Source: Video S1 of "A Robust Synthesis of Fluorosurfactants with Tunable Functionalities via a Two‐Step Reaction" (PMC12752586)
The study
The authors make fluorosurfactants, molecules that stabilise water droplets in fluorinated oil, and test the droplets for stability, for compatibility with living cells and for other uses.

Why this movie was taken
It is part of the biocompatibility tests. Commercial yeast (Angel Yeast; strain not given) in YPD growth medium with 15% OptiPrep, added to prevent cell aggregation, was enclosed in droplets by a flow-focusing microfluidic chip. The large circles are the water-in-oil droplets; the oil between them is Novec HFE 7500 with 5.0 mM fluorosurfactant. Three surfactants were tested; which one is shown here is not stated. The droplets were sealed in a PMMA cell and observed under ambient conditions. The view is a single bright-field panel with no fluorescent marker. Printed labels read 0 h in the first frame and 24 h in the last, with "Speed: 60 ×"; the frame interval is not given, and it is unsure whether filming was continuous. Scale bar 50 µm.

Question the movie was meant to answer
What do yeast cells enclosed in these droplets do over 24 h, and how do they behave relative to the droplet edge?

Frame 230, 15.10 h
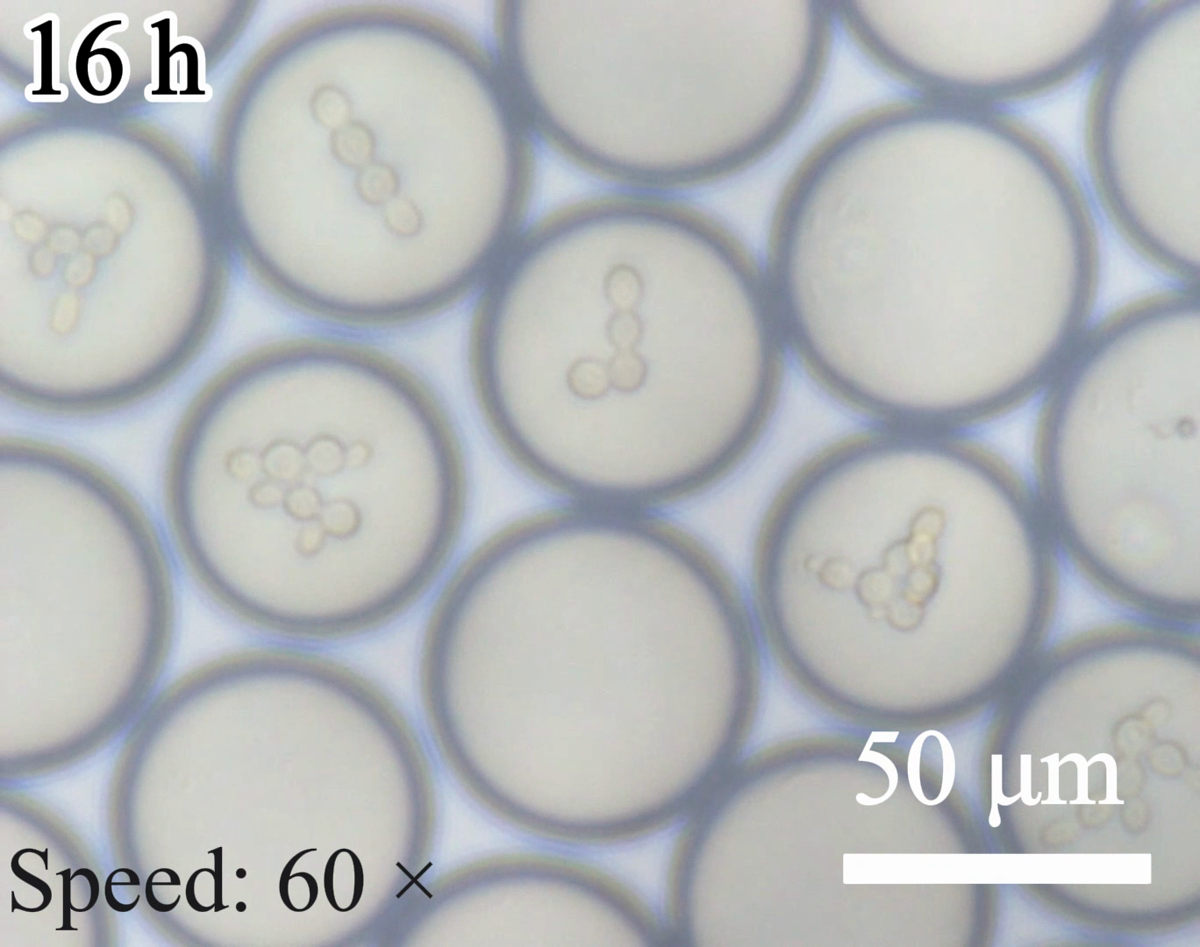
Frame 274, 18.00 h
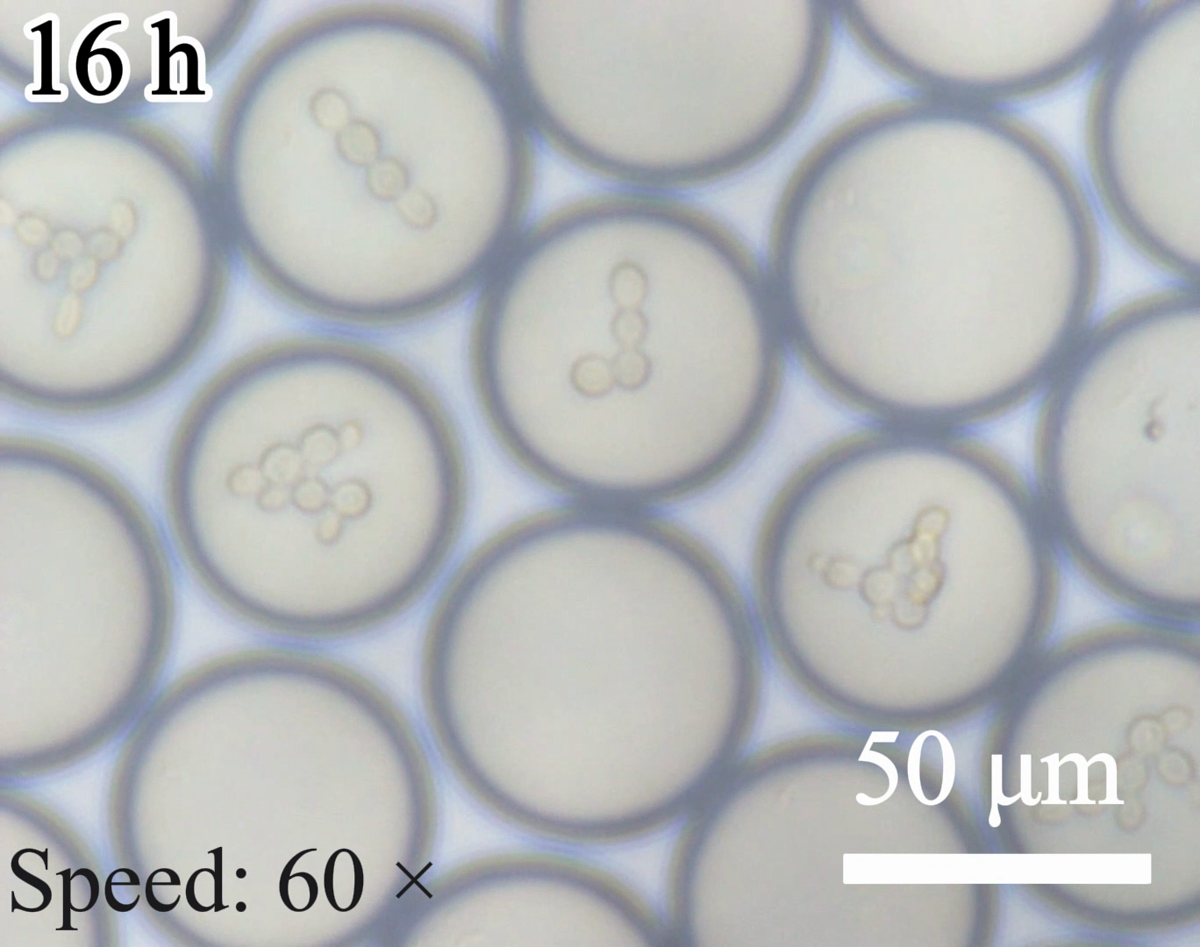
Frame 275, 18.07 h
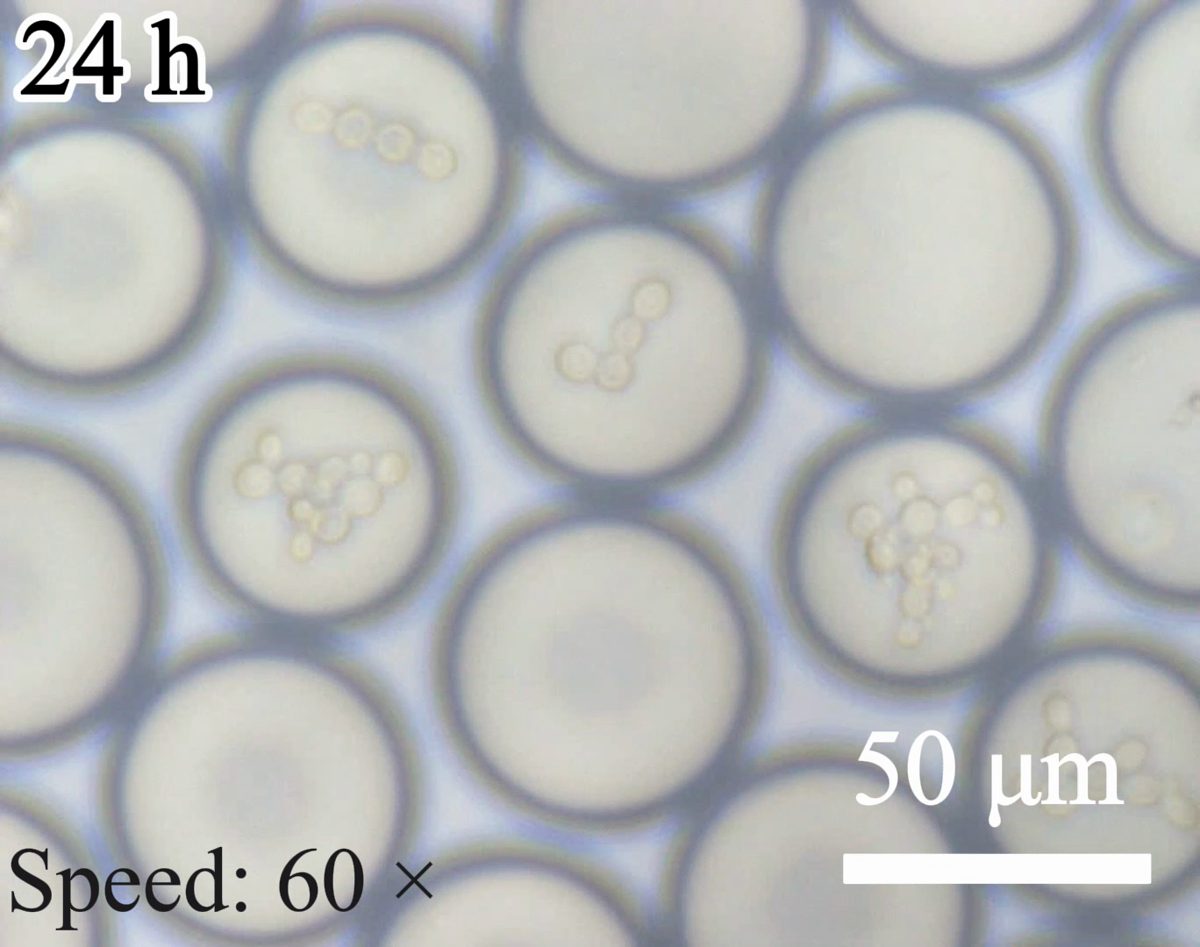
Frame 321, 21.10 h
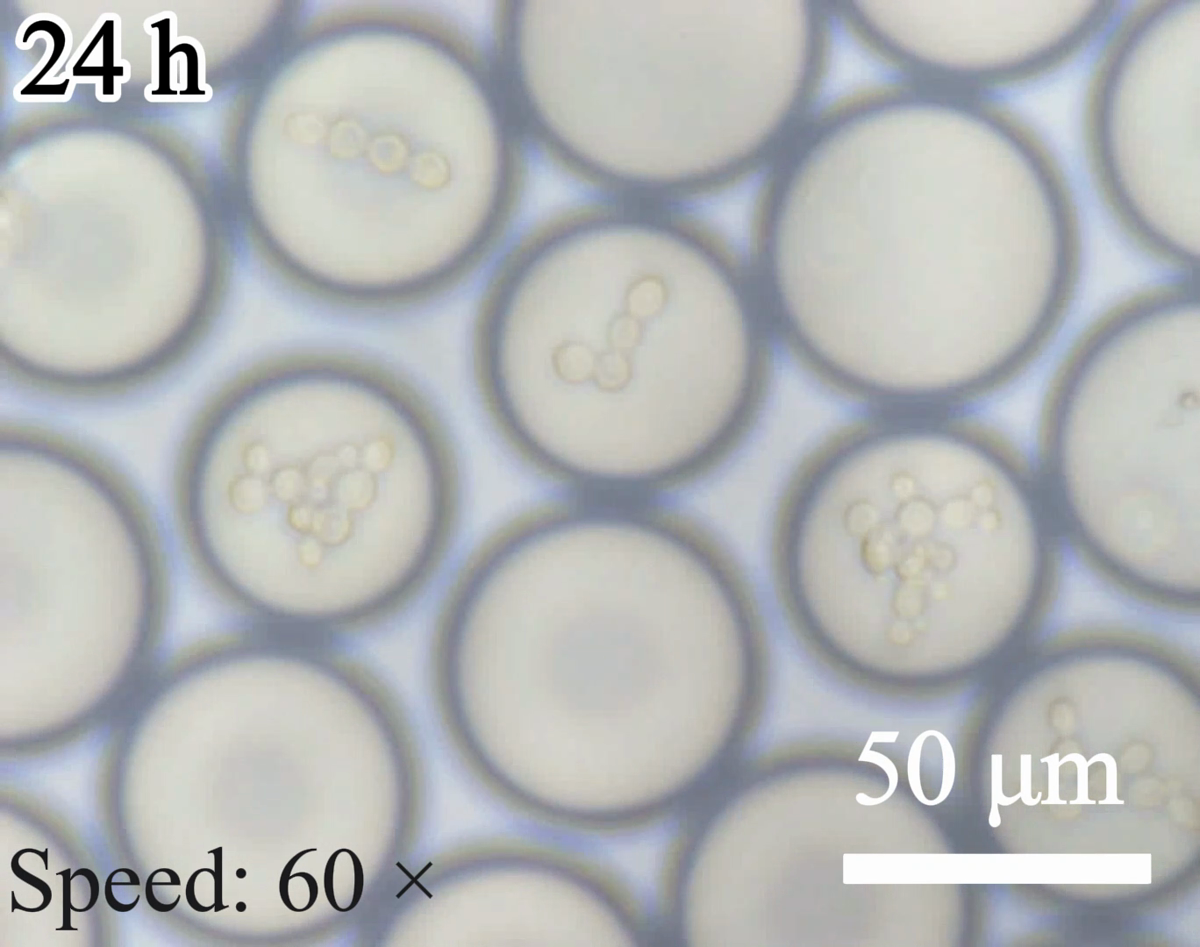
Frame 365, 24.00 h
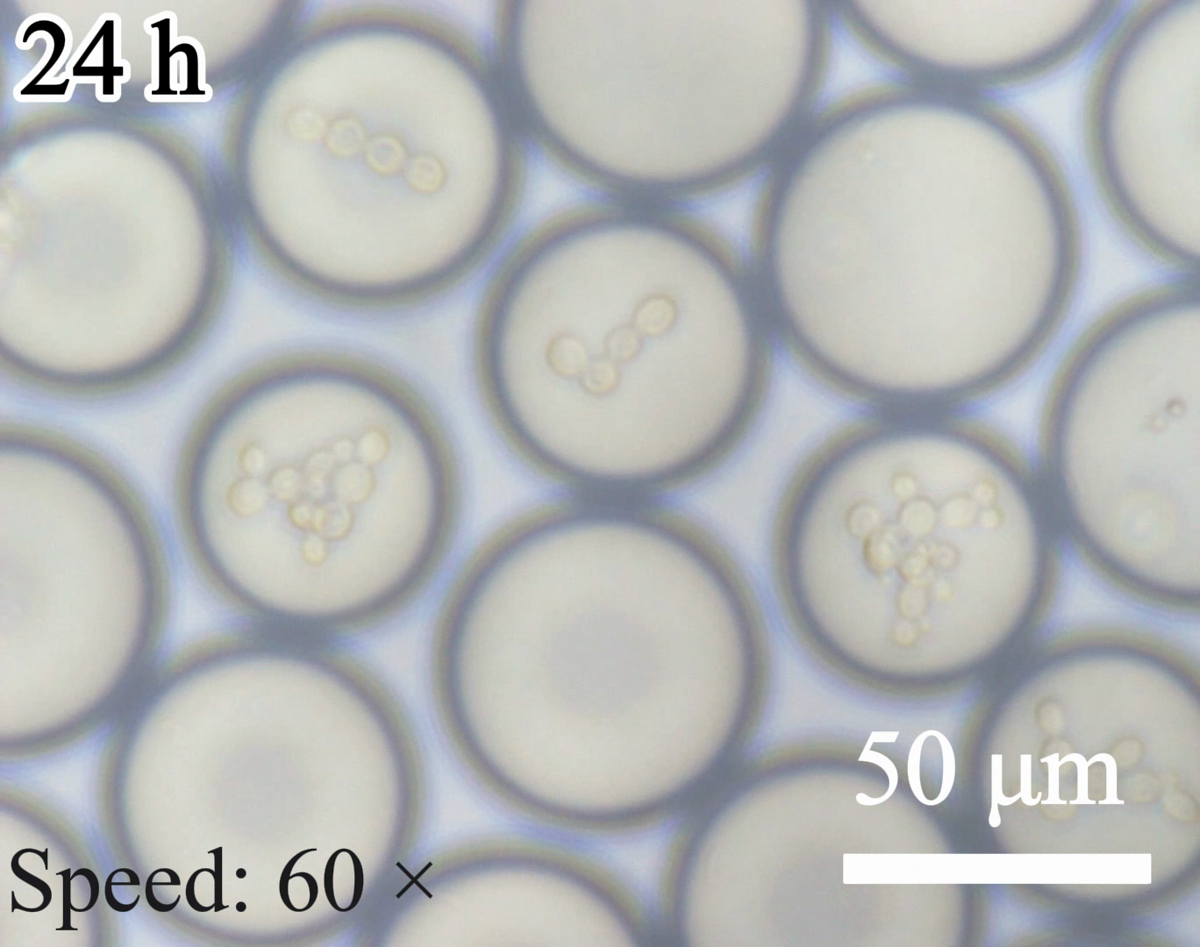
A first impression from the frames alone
A budded family seen at 16 h is missing at 24 h from a droplet that looks shrunken and cell-free. Seen: at printed 16 h this droplet holds a branched family of about seven cells and buds, spanning much of the visible interior. At 24 h a droplet in the same lattice place has most of its area in view, with only a soft dim centre and no resolvable cell throughout the clip. This weakens Note 9's statement that the family is mostly out of view, because the cropped strip looks too narrow to hide a cluster that size. By eye the droplet is narrower than clearly empty neighbours and close to occupied ones, as if yeast had been metabolising in it. Inference: the family may have left the focal plane (floated or been displaced in depth), lysed, or escaped through the interface. Alternatively, another small droplet may have replaced it in the unfilmed 8 h. Loss or escape would bear directly on the biocompatibility question, but the movie does not show it.

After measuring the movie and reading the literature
The "vanished" yeast family sits at the frame edge
A yeast family that seemed to vanish from one droplet between 16 and 24 hours has most likely shifted towards the side cut off by the picture edge, where a blurred cell-like clump can still be seen, and the droplet has shrunk just like its four measured yeast-filled neighbours.

Whether this yeast family is complete at 24 h cannot be tested: the droplet is cropped, eight hours were not filmed, and there is no focus series. What can be tested is the claim that the droplet is cell-free, and that claim fails.

At 16 h the far-left droplet holds about seven cells and buds. At 24 h its middle and right are bare, as the first reader saw. But at the left frame edge, inside the droplet outline, lies a bright, yellow-fringed, lobed object. It is there in 91 of 91 frames of the clip. Its contrast range is 16-22, while the strongest patch of the same size in each of four empty droplets, one cut by the same edge, never exceeded 7.8. Clearly visible families give contrast of similar strength. It looks like the flank of an out-of-focus yeast cluster. The grey central disc is optical, since empty droplets show it too.

Size agrees. From 4 to 24 h this droplet keeps 0.579 of its volume; four other occupied droplets keep 0.555-0.642 and four empties 0.887-0.956. Over the unfilmed 16-24 h gap its ratio is 0.792, against 0.778-0.798 for the occupied and 0.932-0.979 for the empties. Its neighbours and lattice place are unchanged, so an empty droplet did not move in. That osmotic water loss drives the shrinkage is inferred, not tested.

I put yeast still being present at about 96%, and the whole family being there, shifted or turned towards the cropped side, at about 90%. Three measurements go against the stronger claim. The hidden cap is about 115 µm², less than the 200 µm² the family covered at 16 h, so it must be edge-on, stacked or partly in view. The four other families stay near their droplet centres at 24 h (0.07-0.21 R). And the object is too blurred to count: the strict threshold finds 7 µm², although that threshold also loses about half of two visible families at 24 h. Loss of some cells is therefore not excluded (about 5%), and shrinkage does not settle it, since a four-cell droplet shrinks as much as fuller ones in that gap.

The paper says that the yeast stayed mobile and did not adhere to the interface, which would allow the shift. The image of Figure S13 could not be opened. The other two movies contain no yeast. Water transfer between such droplets is described in a paper I opened in part; the yeast study it cites could not be opened.

Verdict: most likely a cropping illusion in one droplet, with no evidence of lysis or escape.

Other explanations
1. Partial loss (some cells lysed or left, a remnant at the edge): about 6%. For: the hidden cap is only 115 µm² in projection against a 200 µm² family; the object is off-centre unlike 4 of 4 other families. Against: 16-24 h volume ratio equals that of droplets with full families. Not decisive: a 4-cell droplet shrinks as much as many-cell ones in that interval, and late loss would barely change the ratio.

2. A different occupied droplet took its place: about 2%. Against: same neighbours, centre moved about 15 px. An empty replacement is contradicted by size: four measured empties have radius 136.5-140.4 px at 24 h, this one 118.5 px. A swap would not be cell loss.

3. Whole family escaped, lysed or went out of focus: about 1%. Against: the edge object. No free cell is seen in the oil around this droplet at 24 h (a check picture, by eye; only part of the oil is in view and in focus).

4. Edge object is an encoding, border or optical artefact: about 1%. Against: 91 of 91 frames, 0 of 4 empties including one cut by the same edge; present in both sharp and heavily compressed frames.

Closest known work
Nearest opened: PMC12752586 (source). Same movie; reports growth and mobility, not a lost family nor, in the passages read, unequal droplet shrinkage.

PMC4735829 (opened in passages): water moves between droplets in fluorinated oil to balance osmotic pressure, citing Boitard et al.; no yeast experiment in those passages.

PMC11356446 (opened in passages): yeast culture in Novec 7500 droplets, with oil reservoirs against shrinkage from oil evaporation; a uniform cause would not pick out occupied droplets.

PMC5282883 (opened): yeast in droplets; no match on shrinkage.

PMC3358915 (Boitard et al., PNAS 2012): could not be opened; title seen in a reference list. From memory only, it reports shrinkage of yeast-holding droplets.

What is left as new: nothing. The loss is not shown, and the selective shrinkage is probably known.

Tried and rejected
- Swap with an empty droplet: rejected on lattice place and radius.
- Edge or compression artefact: rejected with four empty droplets over 91 frames.
- Soft dim centre as out-of-focus cells: rejected, empties show it too.
- Strict cell segmentation of the edge object: only 7 µm²; the same measure finds 153 µm² of the chain at 16 h but only 80 µm² at 24 h, and 177 then 86 µm² for another visible family, so it undercounts blurred or faint cells and cannot settle numbers.
- Position at 0 h: the measure gave a false 28 µm² hit in an empty droplet at 0.74 R, so it is not relied on.
- Colour alone: weak, object slightly below the families.
- A bottom-left empty droplet could not be fitted.

